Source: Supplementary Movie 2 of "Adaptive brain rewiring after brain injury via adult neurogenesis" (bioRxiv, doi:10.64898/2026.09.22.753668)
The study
The authors make a small stab wound in the primary visual cortex of adult male mice and, weeks later, examine brain-wide activity, olfactory bulb circuits and odour-guided behaviour, compared with uninjured mice.

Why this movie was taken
It is a representative recording from the calcium imaging of mitral cells, output neurons of the olfactory bulb. It shows an acute bulb slice (cut at 300 µm) kept at 32–34 °C in oxygenated fluid; no stimulus is described. The text cites it with the Tbet-Cre mice injected with Cre-dependent AAV-Syn-FLEX-GCaMP6f, which labels mitral and tufted cells. Whether this slice is from an intact or injured mouse is not stated. Single greyscale panel, one optical plane centred on the mitral cell layer; GCaMP6f is brighter when calcium rises. Methods give 2.5 Hz for 5 min; the printed clock runs from 0.0 to 272.8 s. Scale bar 50 µm.

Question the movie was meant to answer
What does the calcium signal in individual mitral cells do over several minutes in the slice?

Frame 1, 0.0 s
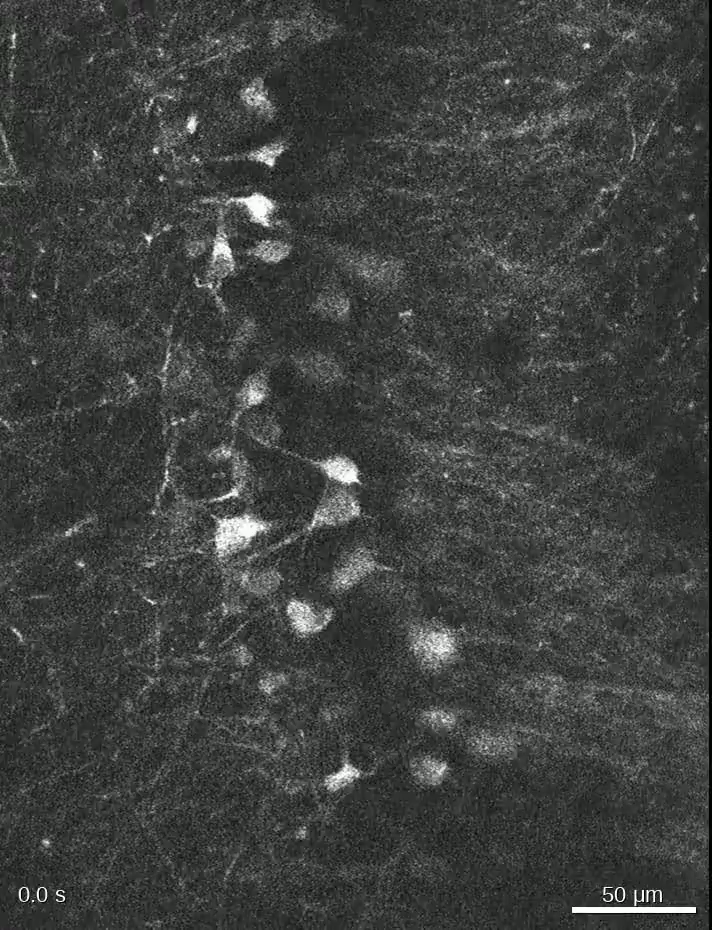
The output stage of the olfactory bulb is laid out here as a band of mitral cells, with GCaMP6f reporting their cytosolic calcium. In the intact bulb, each mitral cell sends one apical dendrite to a glomerulus, where olfactory nerve axons excite it, and spreads lateral dendrites through the external plexiform layer, where granule cells inhibit it at reciprocal synapses. Its axon leaves through the deeper layers toward olfactory cortex. Firing opens voltage-gated calcium channels, and pumps and exchangers then clear the calcium, so bursts should appear as somatic transients, although single spikes may be missed at 2.5 Hz.

Slicing removes breathing-driven input and cortical feedback but spares local circuits, so the recording asks what these cells do without a described stimulus. Intrinsic bursting, glutamate spillover and dendritic inhibition could all shape that activity.

Several somata give off thick dendrites toward one side of the band, probably the external plexiform layer; the finer fibres opposite may include axons heading deeper. Some somata are bright and others, even immediate neighbours, dim. That could reflect different calcium levels, indicator expression or depth in the optical plane, and a few very bright cells might be calcium-loaded by slicing damage. One frame cannot show who is active; only changes within each cell will.

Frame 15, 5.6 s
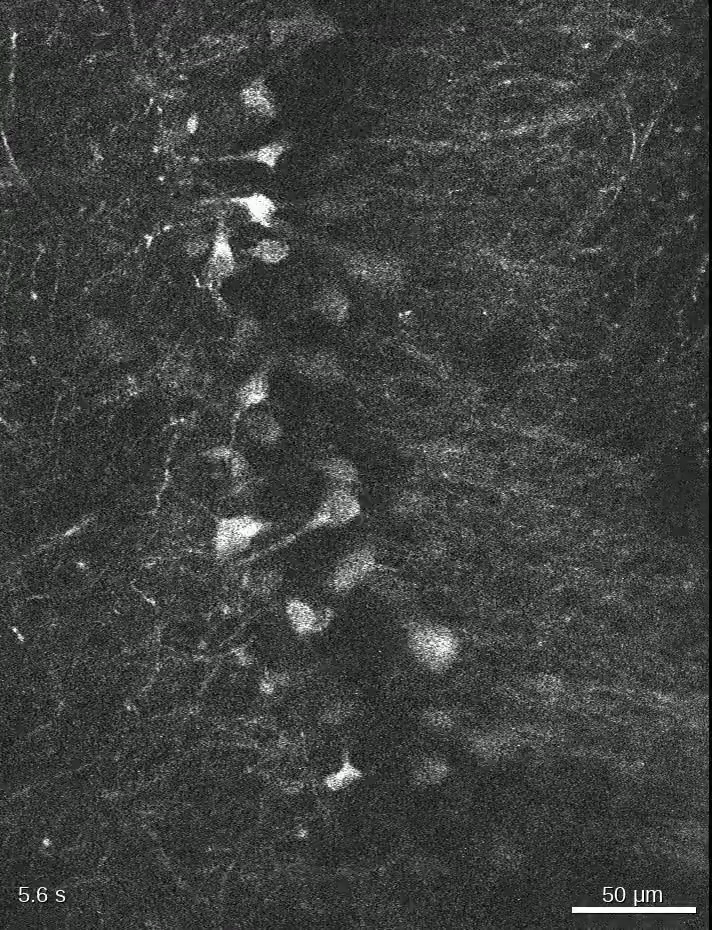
One mitral cell is recovering from a calcium load that began before the recording, so at least some of the uneven starting brightness was activity rather than indicator expression or depth. The upper soma of the touching pair in mid-band stays bright through 0.8 s, falls steeply by 3.2 s and is still low at 5.6 s. Its thin process fades from view with it, suggesting that calcium was raised in both soma and neurite. The cell has probably stopped a burst: calcium channels close, and pumps and exchangers clear the load over a couple of seconds.

Its touching neighbour stays nearly steady, arguing against a focus shift or bleaching and for cell-by-cell activity. A curved process nearby and part of a long, fine neurite also fade, and two deeper somata farther along the band lose more than a third of their starting signal by 4.8 s. That may mean partly shared activity ending, but inhibition cannot be told from a burst ending intrinsically. Several of the brightest cells barely change, consistent with sustained firing, high expression or calcium overload.

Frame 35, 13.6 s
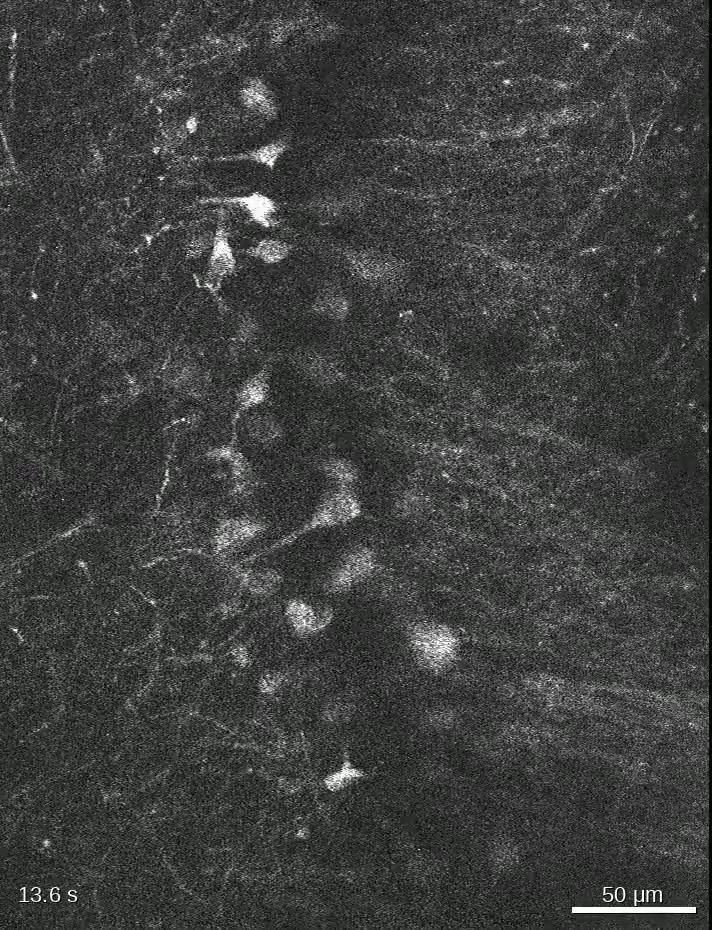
A second mitral cell winds down, this time slowly, so its high calcium was a reversible load rather than damage-locked overload or high expression alone. The bright triangular soma beside the long dendrite of the touching pair stays high to about 6.4 s, then declines unevenly, with a possible partial recovery near 11.2 s, and is down to about half by 13.6 s. GCaMP6f normally releases calcium faster than this, so the slope probably reflects firing that thins out and falters, or slow calcium clearance in a heavily loaded cell.

Farther along the band, a dim, deeper soma fades from view by 8.0 s, well before that cell reaches its low, and a blurred soma deeper still dims more gradually. A third deep soma does the opposite: it is almost invisible at the start and emerges over the first 14 s, with a thin process, probably as its calcium rises. These cells are therefore not switching off together, which weakens the idea of one shared event ending, though staggered inhibition remains possible. The upper cell of the pair stays low, and the brightest cells hold steady.

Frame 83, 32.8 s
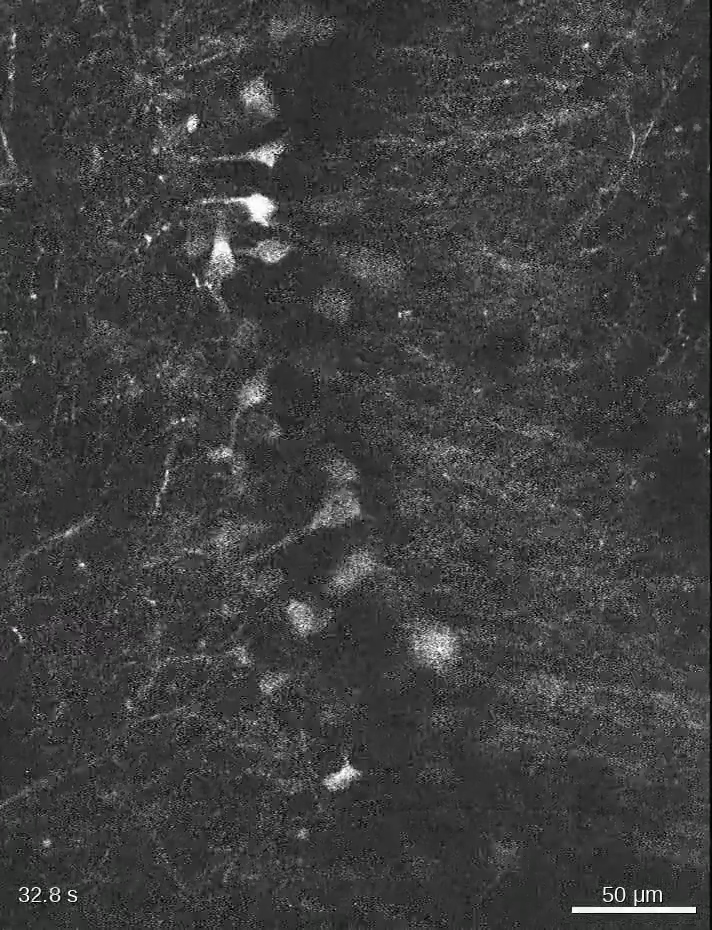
The triangular mitral cell that was winding down finishes its decline and stays quiet, so its calcium load lasted far longer than the upper paired cell's first one. The soma is still dimming at 16.8 s, is low by about 20 s and shows no recovery by 32.8 s. Clearance has probably overtaken a calcium entry that dwindled as firing stopped, though the signal cannot separate intrinsic silencing from inhibition by granule cells.

The upper paired cell meanwhile stirs weakly. Its soma begins to brighten at about 15 s, reaches nearly twice its earlier low around 21.6 s and ebbs back by about 29 s, while its dendrite stays dark. This is probably sparse firing that loads the soma a little without filling the dendrite. Its partner drifts down over the same period, so the rise is not a shared brightening.

The curved process farther along the band, with the faint body beneath it, dims later, mainly after 26.4 s. If this is a calcium fall, it adds to the evidence for staggered, cell-by-cell activity. The brightest somata persist, so sustained firing, strong expression and calcium overload remain unresolved for them.

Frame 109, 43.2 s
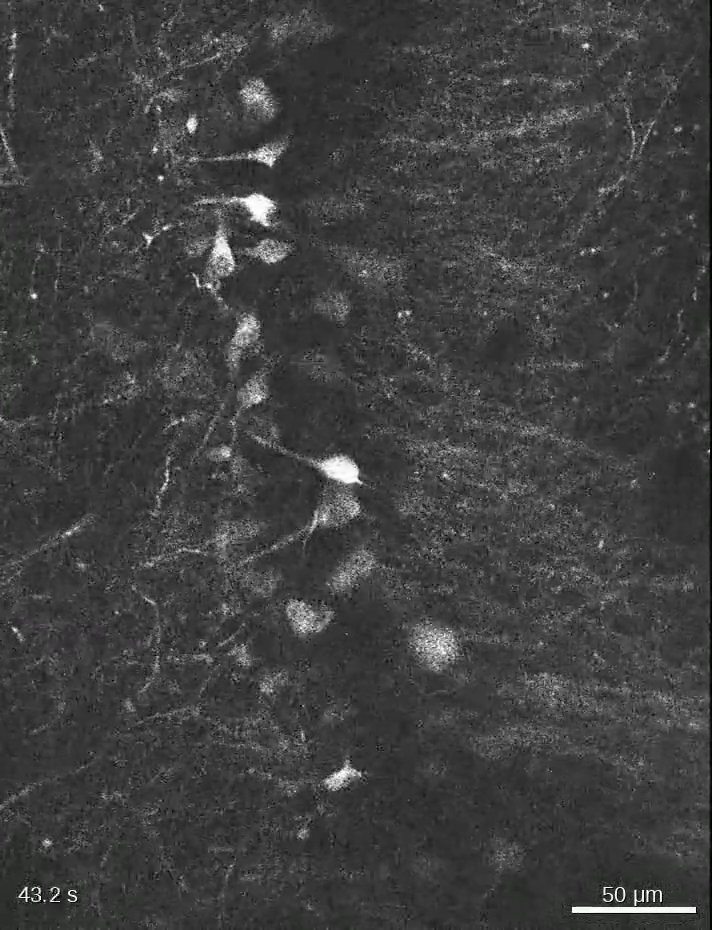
The upper cell of the touching pair fires up again strongly after about half a minute of low or weak calcium, so it is a living, repeatedly active mitral cell. Its soma is still dim at 34.4 s, bright by 36.8 s, highest near 41.6 s and still high at 43.2 s. Its own thin dendrite, which runs away from the partner's, comes into view with a short process at the opposite pole. A fine process passing beneath the partner brightens in step as well, so it probably belongs to the upper cell too. Calcium has probably risen through much of the cell as repeated spikes spread into its neurites. GCaMP6f should dim within seconds of a single burst, so the plateau probably reflects continuing calcium entry from sustained firing. Intrinsic bursting or slow glomerular excitation could drive it.

The lower partner's soma and long dendrite barely change; touching cells need not be coactive.

A faint, elongated soma farther along the band, toward the cluster of brightest cells, follows later: it is just starting to rise at 41.6 s and is close to full brightness, with its process, by 43.2 s. That lag of several seconds argues against one synchronous trigger, though slower network recruitment remains possible.

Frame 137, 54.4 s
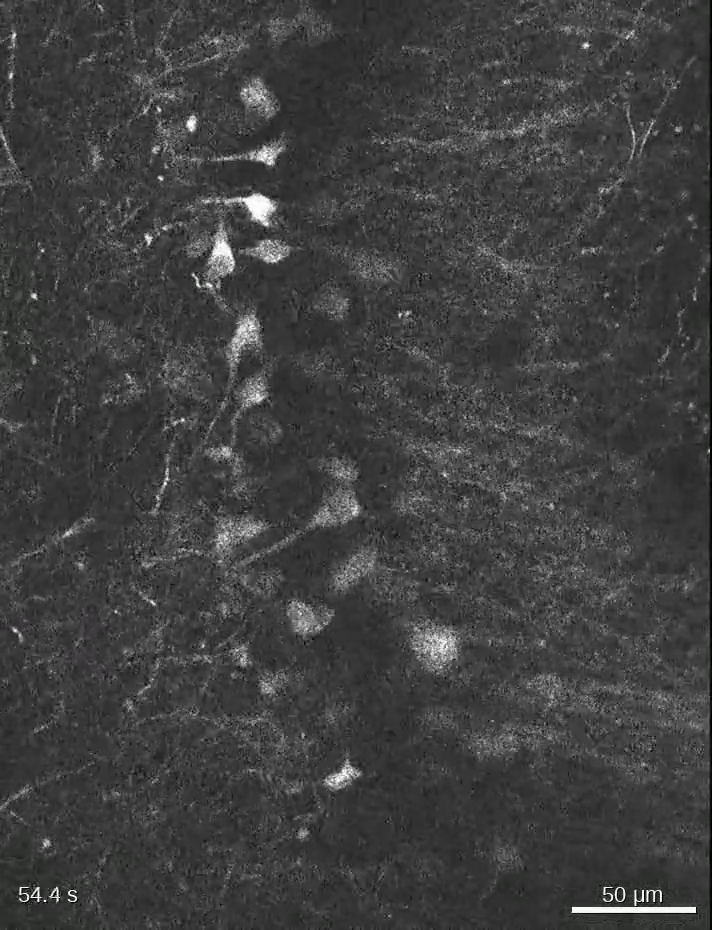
The upper cell of the touching pair ends its sustained bout in two steps, so its output tapers through weaker firing rather than switching off cleanly. Its soma is still bright at 44.8 s as its dendrite fades, then falls by 46.4 s to about two-thirds of its peak. It wavers there until 51.2 s, with the dendrite faintly visible again, before dropping to a low by 52.8 to 54.4 s. The dendrite probably clears first because thin processes have more membrane per volume for calcium extrusion. The shoulder suggests thinner spiking, and the quick second fall suggests clearance still works. The fine process beneath the partner fades with the upper cell's dendrite, as expected if both are its neurites.

The partner's soma stays steady, so the shoulder is cell-specific. The elongated soma that rose at 43 s completes its rise and holds a flat plateau.

The triangular cell stirs again: its soma, dim since about 20 s, brightens by 54.4 s to nearly twice its resting level, in the same triangular outline. A blurred, deep soma that dimmed early also becomes clearer. Several cells are therefore active at different times, not as one ensemble.

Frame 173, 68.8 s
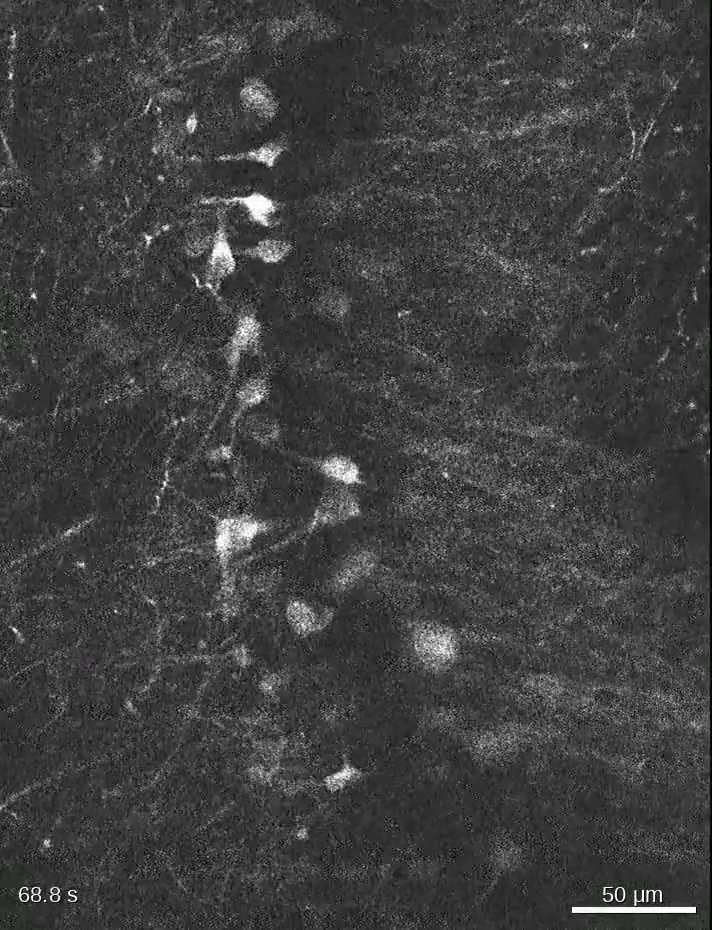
The upper cell of the touching pair enters another sustained bout after only a few seconds of quiet, compared with about half a minute before its previous one, so its bursting is not regularly paced. Its soma is still dim at 56.8 s, brightens at 59.2 s and is high by 60 s, when its dendrite reappears. The soma remains bright through 68.8 s although the dendrite fades, so calcium entry probably continues at a lower rate. Its partner again shows no matching rise.

The triangular cell that wound down early on is recruited in two steps. The small rise that began at 54.4 s sinks back by about 61 to 65 s, and then the soma climbs steeply from 65.6 s and is several times brighter by 68.8 s. A false start of this kind suggests a cell hovering near threshold before sustained firing takes hold. Its main rise comes some seconds after the upper cell's, which favours independent bursting or slow recruitment over a synchronous trigger.

Near the bright cell at the band's far end, a large dim soma with a dark nucleus also emerges between about 56 and 66 s, probably as its calcium rises slowly.

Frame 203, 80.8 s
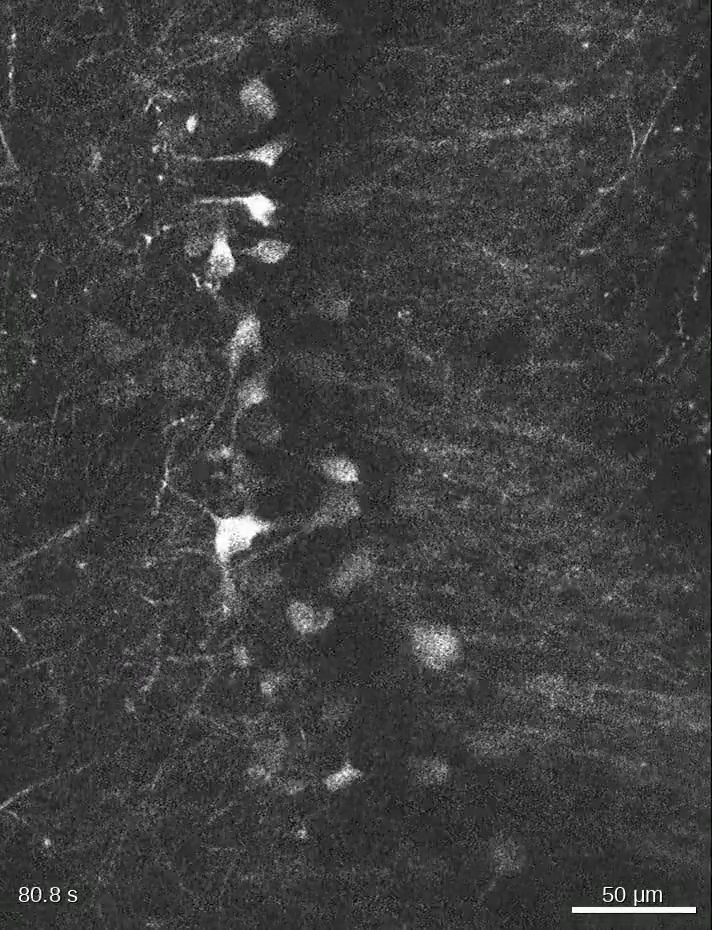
The triangular cell now drives itself into a strong, sustained calcium rise. Its soma changes little at 70.4 s, brightens by 72.8 s, is near its maximum by 75.2 s and stays high through 80.8 s; the display is partly saturated there, so smaller swings on the plateau could be hidden. Its position and outline match the mitral cell that was bright at the start and wound down by 20 s, so it fires in repeated, long bouts.

A neurite lights up with it: a thin process now links the soma to a branched fibre on the presumed plexiform side, probably as spikes spread into a lateral dendrite, where calcium could trigger glutamate release onto granule cells. A vertical process crossing its edge is bright too, but it stayed faint during this cell's first high period, so it may belong to another neuron.

The upper paired cell ebbs by 72.0 s, rebounds with its dendrite at about 75 s, then wavers down by 80.8 s. The overlap of that rebound with the triangular cell's rise could reflect shared glomerular excitation, but one coincidence is weak evidence, and their different durations imply cell-specific control. The partner dims slightly, and a blurred deep soma beyond the brightest cluster has faded from view.

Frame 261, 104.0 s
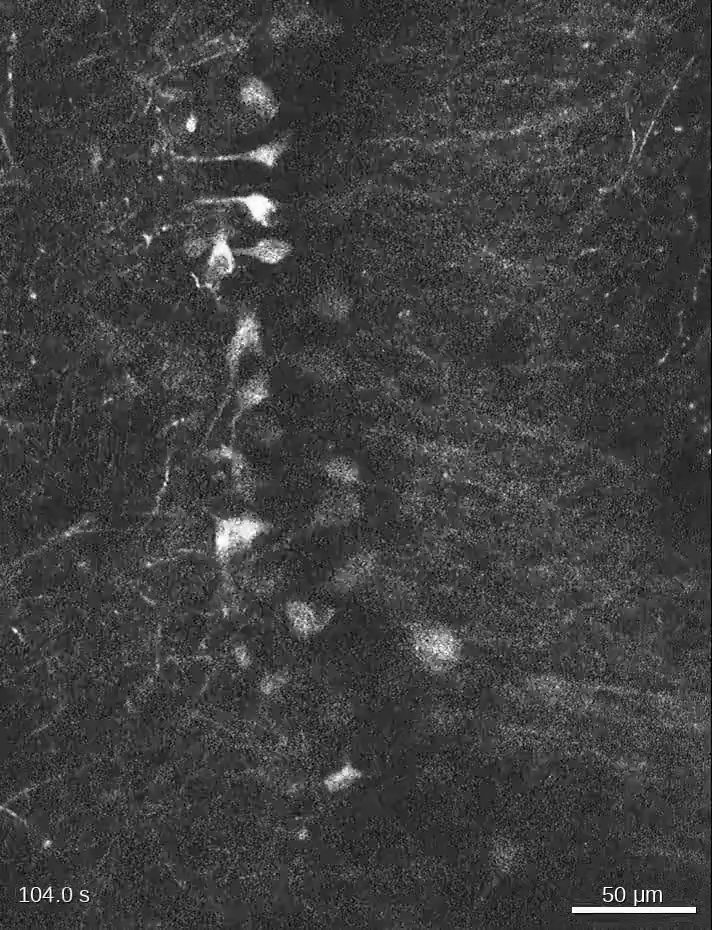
A third cell now fires its own bout while the strongly active triangular cell holds its calcium high, so the bouts differ in length from cell to cell. A deeper soma far along the band, faint at 80.8 s, is bright by 84.8 s, still high at 88.0 s, weaker by 92.8 s and lost from view by 96.0 s. It lies where the deep soma faded near the start, so it is probably that cell, active again for some 12 s.

The upper cell of the touching pair goes quiet by about 84 s, then fires one brief burst: its soma and dendrite rise by 89.6 s, peak near 90.4 s and are low again by about 94 s. This falls within the deep soma's bout, but the two start and stop at different times, so neither synchrony nor inhibition can be read from it.

The triangular cell stays near its maximum to about 100 s, then eases by 104.0 s as its thin process fades. A plateau of some 25 s probably needs continuing calcium entry from sustained firing. The decline may mean that firing is slowing, with calcium clearing first from the thin neurite. The lower partner reaches its dimmest level so far, after a slow decline without bursts.

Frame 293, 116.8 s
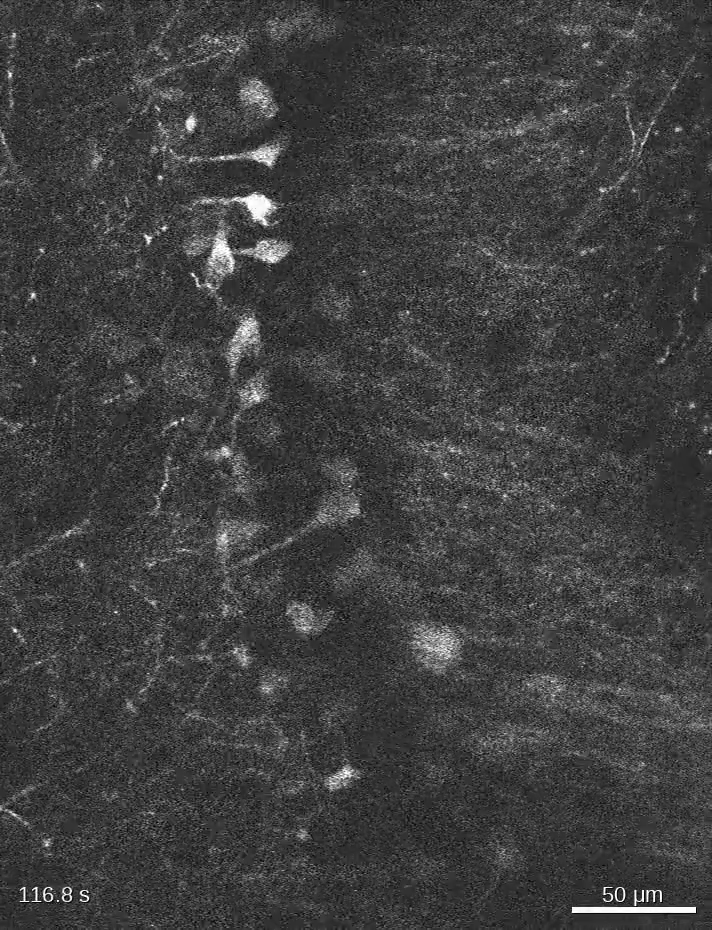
The strongly active triangular mitral cell ends its long bout gradually. Its soma is still bright at 105.6 s, dimmer by 108.8 s, and falls unevenly to a low by 116.8 s. GCaMP6f should clear faster than this once spiking stops, so firing probably thinned out rather than halting, or a heavy calcium load is being extruded slowly.

The upper paired cell fires again, but only briefly: it peaks at 105.6 s, with a faint rise in its own dendrite, and is much lower by 107.2 s, consistent with a short spike cluster.

The lower partner recovers from its slow decline. Its soma brightens by roughly half between 104 and 116.8 s, and its long dendrite, which is continuous with that soma and runs away from the upper cell's thinner one, becomes clear again. It shows no jump at the upper cell's brief burst. Calcium entry during weak, sustained firing is plausible, but so gradual a change in soma and dendrite together could also come from a slight focus shift. A blurred soma just deeper than the pair is fading over the last few seconds, again without a match in its neighbours.

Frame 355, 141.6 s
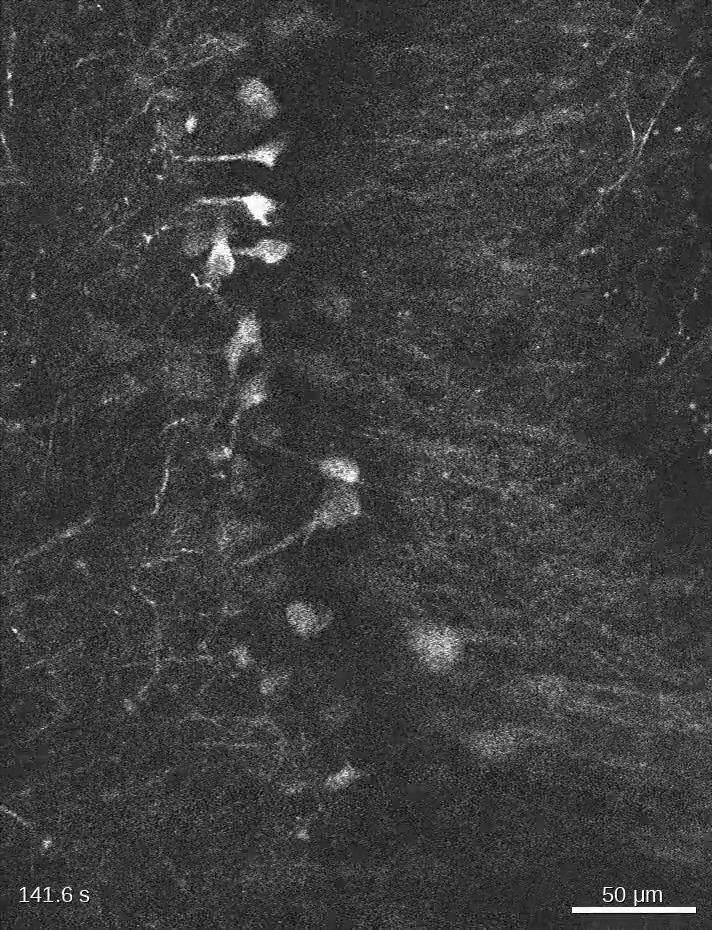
The upper cell of the touching pair fires again after roughly half a minute of quiet, its longest and flattest so far. Its soma is low from 116.8 s through 137.6 s, rises from about 138 s and is bright by 141.6 s, so calcium entry restarted within a few seconds, probably through a new spike burst. The much shorter gaps before its earlier bouts argue against a fixed pacemaker.

The upper cell's own thin dendrite reappears faintly with the burst. The partner's soma and long dendrite stay visible throughout the quiet period and do not jump with it, so each cell's dendrite follows its own soma.

The triangular cell sinks to its resting level and has not restarted. Deeper, blurred somata change in opposite directions: one far along the band, bright at the start and again around 50 to 72 s, is clear once more by about 124 s, whereas the soma just deeper than the pair has faded by about 122 s, and another near the band's far end is half gone by 129.6 s and lost by 141.6 s. Fine fibres beside the reappearing soma hold steady, so slow, cell-by-cell calcium changes are more likely than a focus shift.

